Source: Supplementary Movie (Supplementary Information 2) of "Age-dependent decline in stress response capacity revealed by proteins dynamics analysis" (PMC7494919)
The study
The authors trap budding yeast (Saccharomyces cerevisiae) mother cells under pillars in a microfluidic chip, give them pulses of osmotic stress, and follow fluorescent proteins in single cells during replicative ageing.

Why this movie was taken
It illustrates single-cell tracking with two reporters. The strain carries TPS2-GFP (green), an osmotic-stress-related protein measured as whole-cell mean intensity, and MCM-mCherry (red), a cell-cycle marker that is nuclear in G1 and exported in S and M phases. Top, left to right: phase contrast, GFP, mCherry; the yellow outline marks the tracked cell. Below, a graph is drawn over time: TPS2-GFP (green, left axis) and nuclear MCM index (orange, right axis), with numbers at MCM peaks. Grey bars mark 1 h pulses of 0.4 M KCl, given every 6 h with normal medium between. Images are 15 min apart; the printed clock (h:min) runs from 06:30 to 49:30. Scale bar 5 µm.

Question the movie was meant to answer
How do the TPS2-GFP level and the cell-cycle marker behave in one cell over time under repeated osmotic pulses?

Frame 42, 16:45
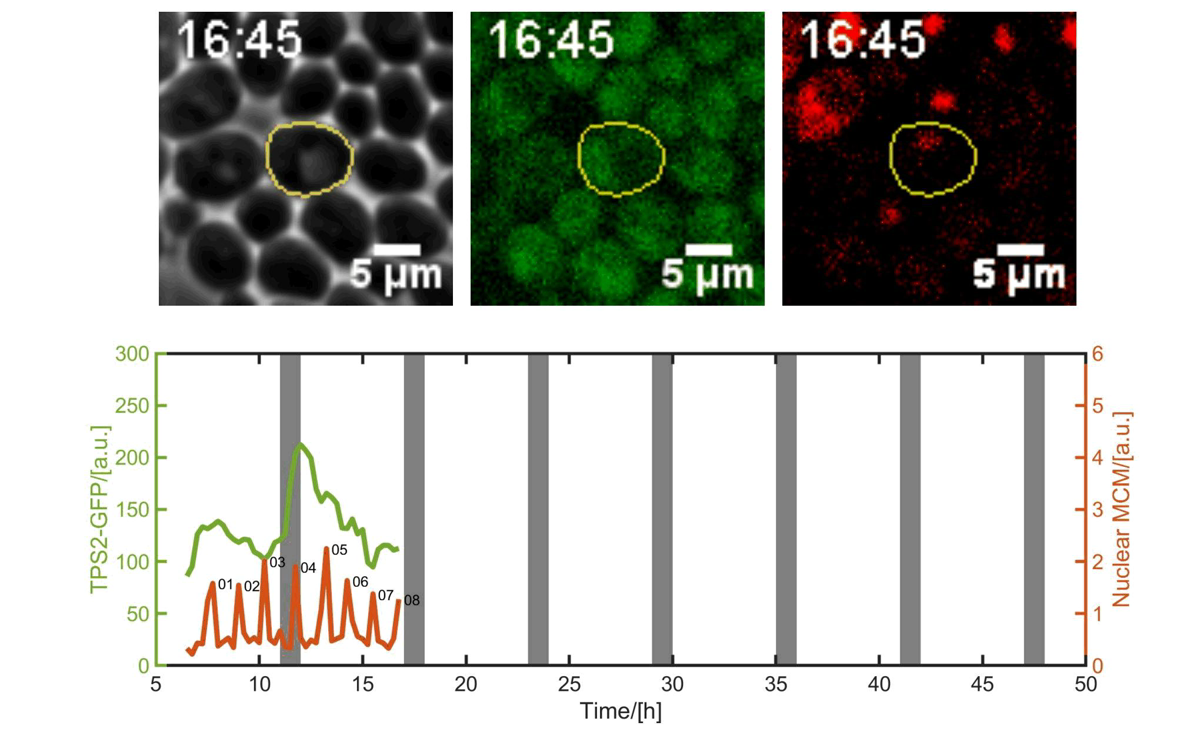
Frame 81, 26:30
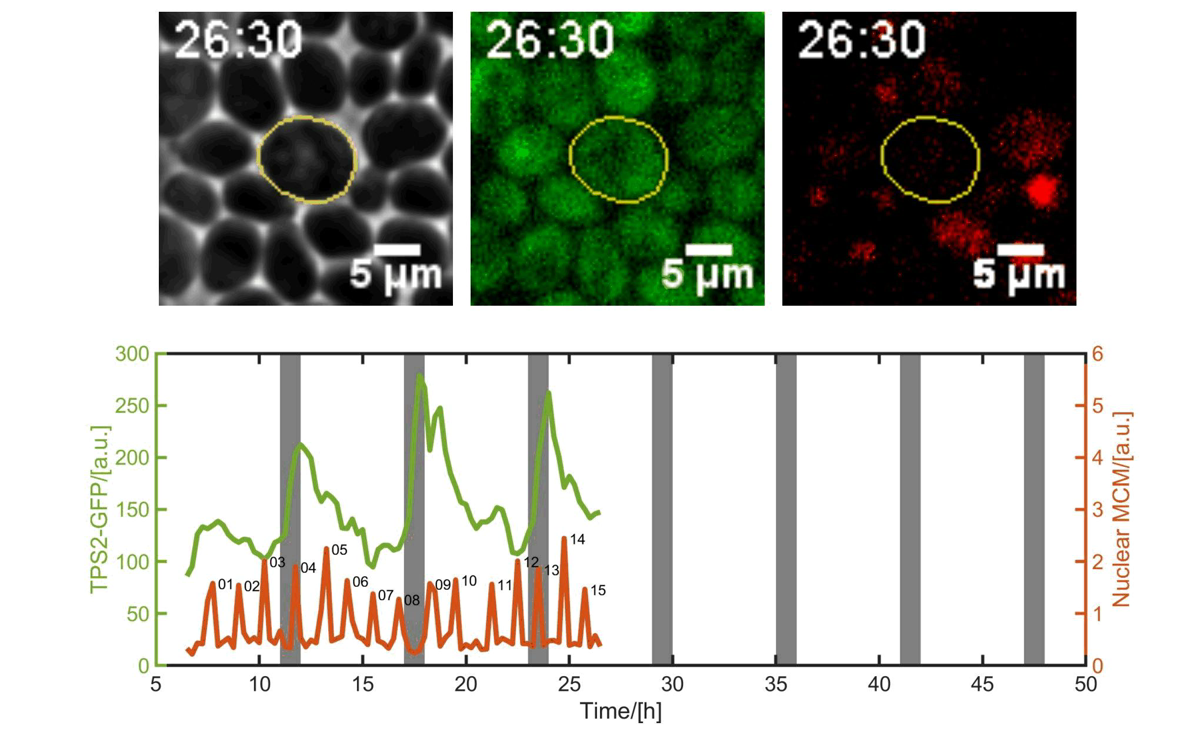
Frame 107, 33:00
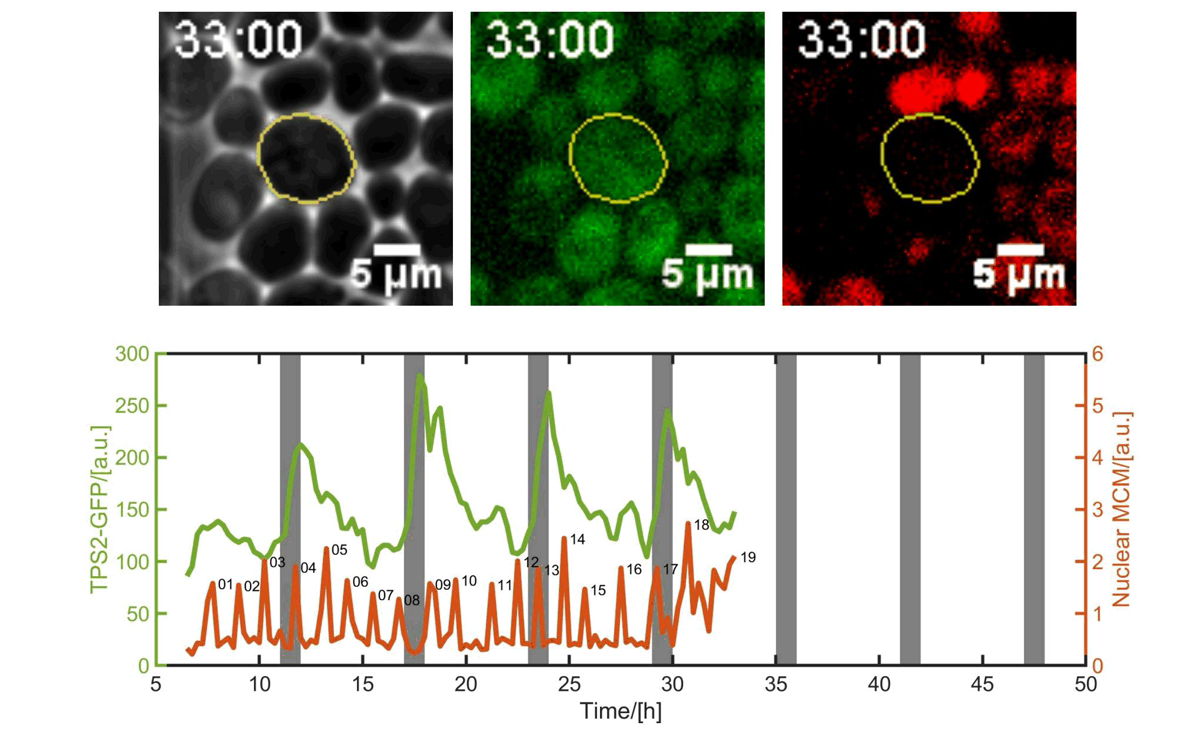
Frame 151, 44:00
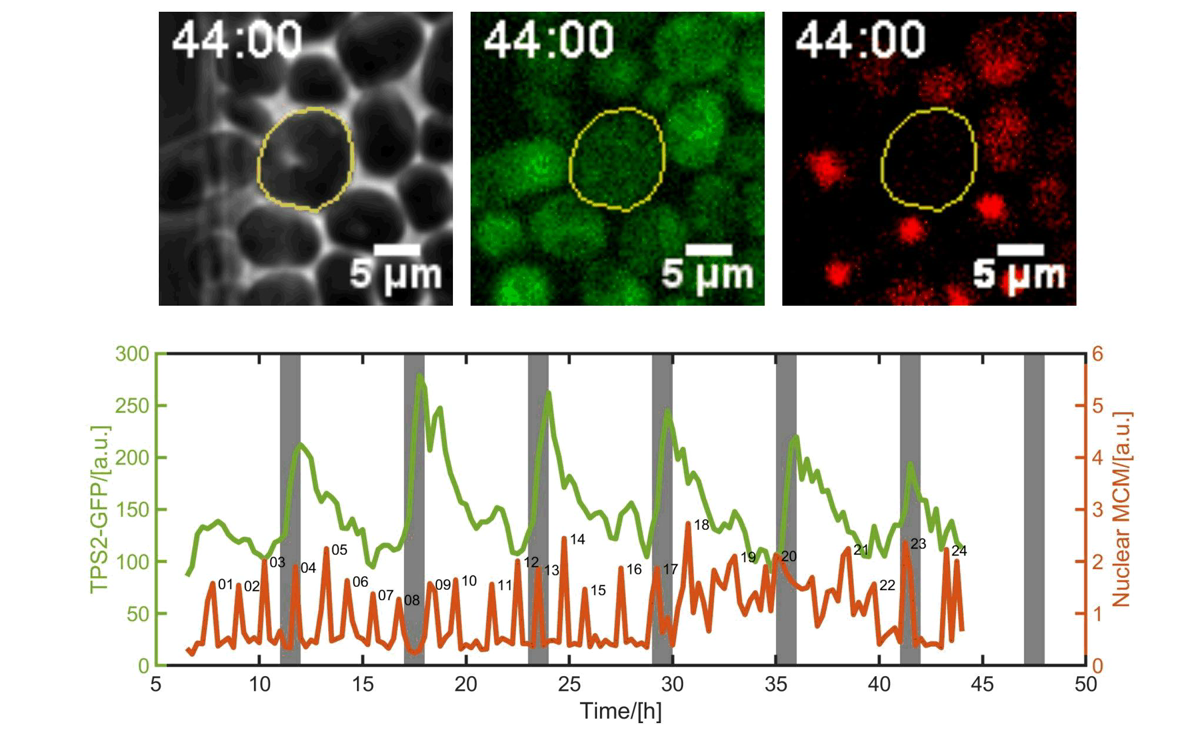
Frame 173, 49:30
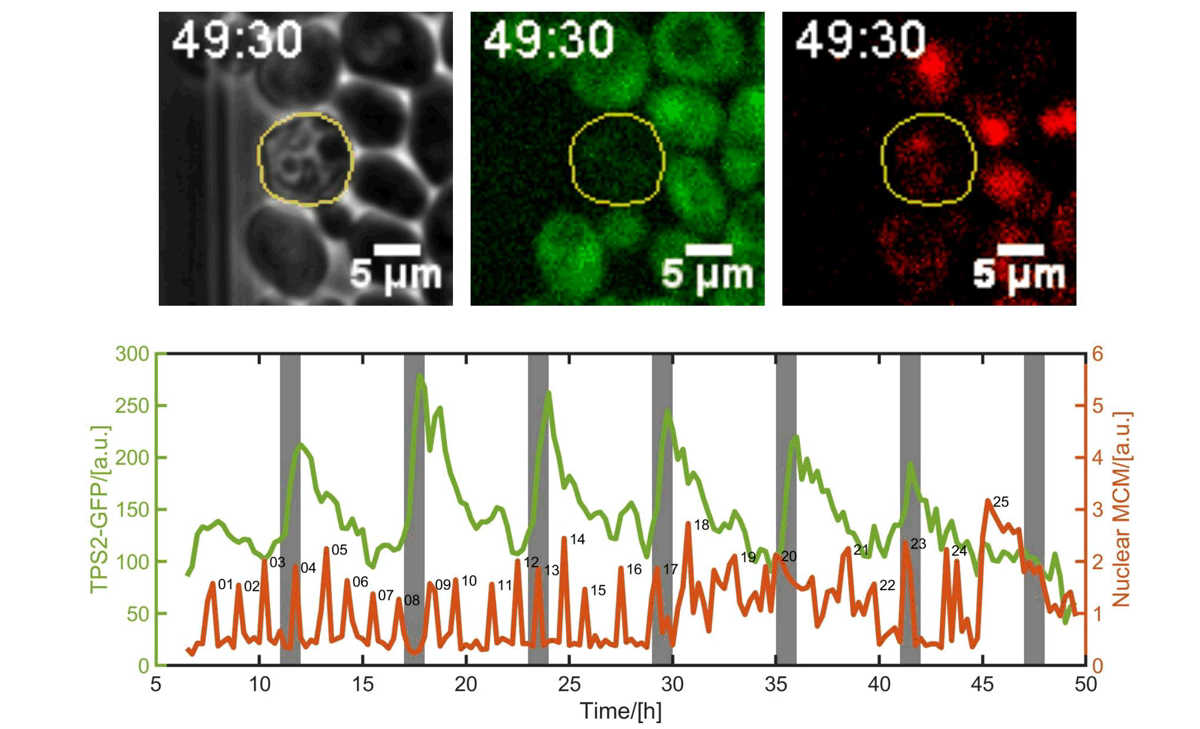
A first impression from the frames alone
Nuclear MCM stays in from 45:00, about 2 h before the seventh pulse, and precedes the lost stress response and death. Seen: most earlier nuclear MCM entries last one 15 min frame and the longest three. The one at 45:00 gives the highest index of the movie (about 3.2) and is still high at 46:45, before any salt. TPS2 then fails to rise and the cell collapses at 49:00. Known: MCM stays nuclear while CDK activity is low. Inference: a terminal G1-like arrest comes first, and failure of stress-gene induction follows. MCM persistence could therefore be an early live marker of imminent loss of stress competence. Permanent loading, failed nuclear export or a damaged nucleus are alternatives.

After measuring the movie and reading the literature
An old yeast cell stalls before dying
One ageing yeast mother keeps a cell-cycle protein in its nucleus for at least three hours shortly before it dies, probably because it has stalled before copying its DNA, but its salt response was already weaker before that, so the stall cannot be shown to come first.

The order of events, which is the interesting part of the claim, could not be tested: there is one tracked cell, salt came only every six hours, and there is no Whi5 or DNA marker. What follows concerns that one mother.

A budding yeast mother divides a limited number of times, then stops and dies. This one carries MCM, which sits in the nucleus before DNA copying, and TPS2, which rises after salt.

The stall-like event is real. A compact red nucleus appears at 45:00 and is there in 13 of 13 frames to 48:00, then becomes diffuse until death. After the early, uniformly red stage, 12 to 23 earlier nuclear visits lasted at most 2 to 5 frames, depending on the threshold. The plotted index alone would not have shown this: at 30-40 h it is high in 37 of 40 frames, but only 8 of those show a nuclear spot, because a maximum-over-mean ratio is unstable in a dim cell. The cell enlarges and no bud was seen, though crowding limits that.

At pulse 7 the neighbours rise 1.70-fold and the mother 1.01-fold, so salt arrived and she did not respond. Nuclear MCM therefore came before the first failed test. It did not demonstrably come before the loss: the last working test was at 41-42 h. That pulse was already weaker, 1.56-fold and half the neighbours' gain, against 0.76 to 1.32 of their gain at pulses 1-5. A bright granule and a cell-specific phase change appear from about 42 h. General failure that stalls the cycle and weakens induction in parallel fits equally well.

Two measurements weaken that reading too. TPS2 shows no steady fall over pulses 1-5, and the first phase change at 40:15 is mostly shared with neighbours. Earlier decline rests largely on one pulse.

A terminal stall before DNA copying is known: Moreno and colleagues saw it with Whi5 in 76.8% of old mothers, still growing. Neurohr and colleagues showed poor gene induction in over-large G1-arrested cells. Altered transport or a faulty last mitosis remain possible.

The source paper uses MCM to count divisions and does not single out its retention. Its Figure 3a includes a slow-cycling mother that kept high TPS2 before death, and Figure 5 shows stress-factor entry roughly unchanged late in life. Both speak against a general rule.

What is left as new is one example with a different marker. To test the idea, align many mothers on the last MCM entry, give salt at varied delays, and add Whi5, DNA and bud markers, with mothers aged without KCl.

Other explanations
(1) General terminal collapse with arrest and lost induction in parallel (about 60% as the causal account; compatible with G1 arrest). For: weaker pulse 6, phase change and granule from about 42 h, then MCM retention, then lysis. Against: pulse 6 is one event and still a real response.
(2) Failed nuclear export or damaged envelope/pores (about 15%). For: published slower transport and broader, lower Msn2 pulses in old cells; red becomes irregular from about 46:15 and spreads after 48:00. Against: export worked after 43:15; signal is compact at first.
(3) Aberrant mitosis (about 10%). For: brighter, larger nuclear signal; genome missegregation rises late in life. Against: that event usually sends the genome to the daughter; similar nuclear area was seen at 41:15-41:30; no DNA marker.
(4) Index artefact: under 5% for the terminal event (spot in 8 of 8 frames), but it accounts for most of the high index at 30-40 h (29 of 37 frames have no visible spot).
(5) Salt not delivered: excluded, neighbours rise 1.70-fold. Saturation does not explain the tracked cell, whose GFP mean is 56.
(6) Over-large cell fails gene induction (about 20% as contributor): known in other settings, but area grew only about 7% from pulse 6 (94 um2 at 41:30) to 45:00 (101).

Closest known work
Nearest: PMC6744273 (Moreno 2019; opened passages): most old yeast arrest in G1 before death, Whi5 nuclear in 76.8% (n = 50), still growing, chaperone collapse coincident. Same: terminal G1-like nuclear retention with growth. Differs: Whi5 rather than MCM; no osmotic test in the passages read. What is left as new: only the use of MCM and one failed TPS2 pulse in the same cell.
PMC7494919 (source; opened): TPS2 decline and longer last cycles; terminal MCM not singled out.
PMC6386581 (Neurohr 2019; opened passages): over-large G1-arrested cells induce genes poorly and old large cells share features; differs in cdc28 arrest, galactose and pheromone.
PMC6579512 (Rempel 2019; opened passages): slower transport, flatter Msn2 pulses with age.
PMC6850777 (Crane 2019; opened passages): terminal genome missegregation, longer G1.
PMC12955095 (Mobaraki 2026; opened passages): nuclear size and proteostasis trajectories.

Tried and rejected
Index alone as evidence: rejected (29 of 37 high-index frames at 30-40 h have no visible spot). Salt-delivery failure: rejected. Chance TPS2 fluctuation at pulse 6: rejected, 1.56 against a maximum of 1.10 at 20 non-pulse times. Steady TPS2 decline from the first pulse in this cell: not supported by folds at pulses 1-5. Phase darkening loss at 40:15 as cell-specific: withdrawn, since neighbours change nearly as much until about 42 h. Duplicate frames: none. Nuclear swelling as a terminal sign: rejected. A left-edge neighbour with a bright nucleus from 43:15 to 45:45 is gone from that place by 46:00, of unknown age and with no pulse in its window: it neither confirms nor refutes. My searches returned no paper pairing terminal MCM retention with osmotic induction; a limited search.

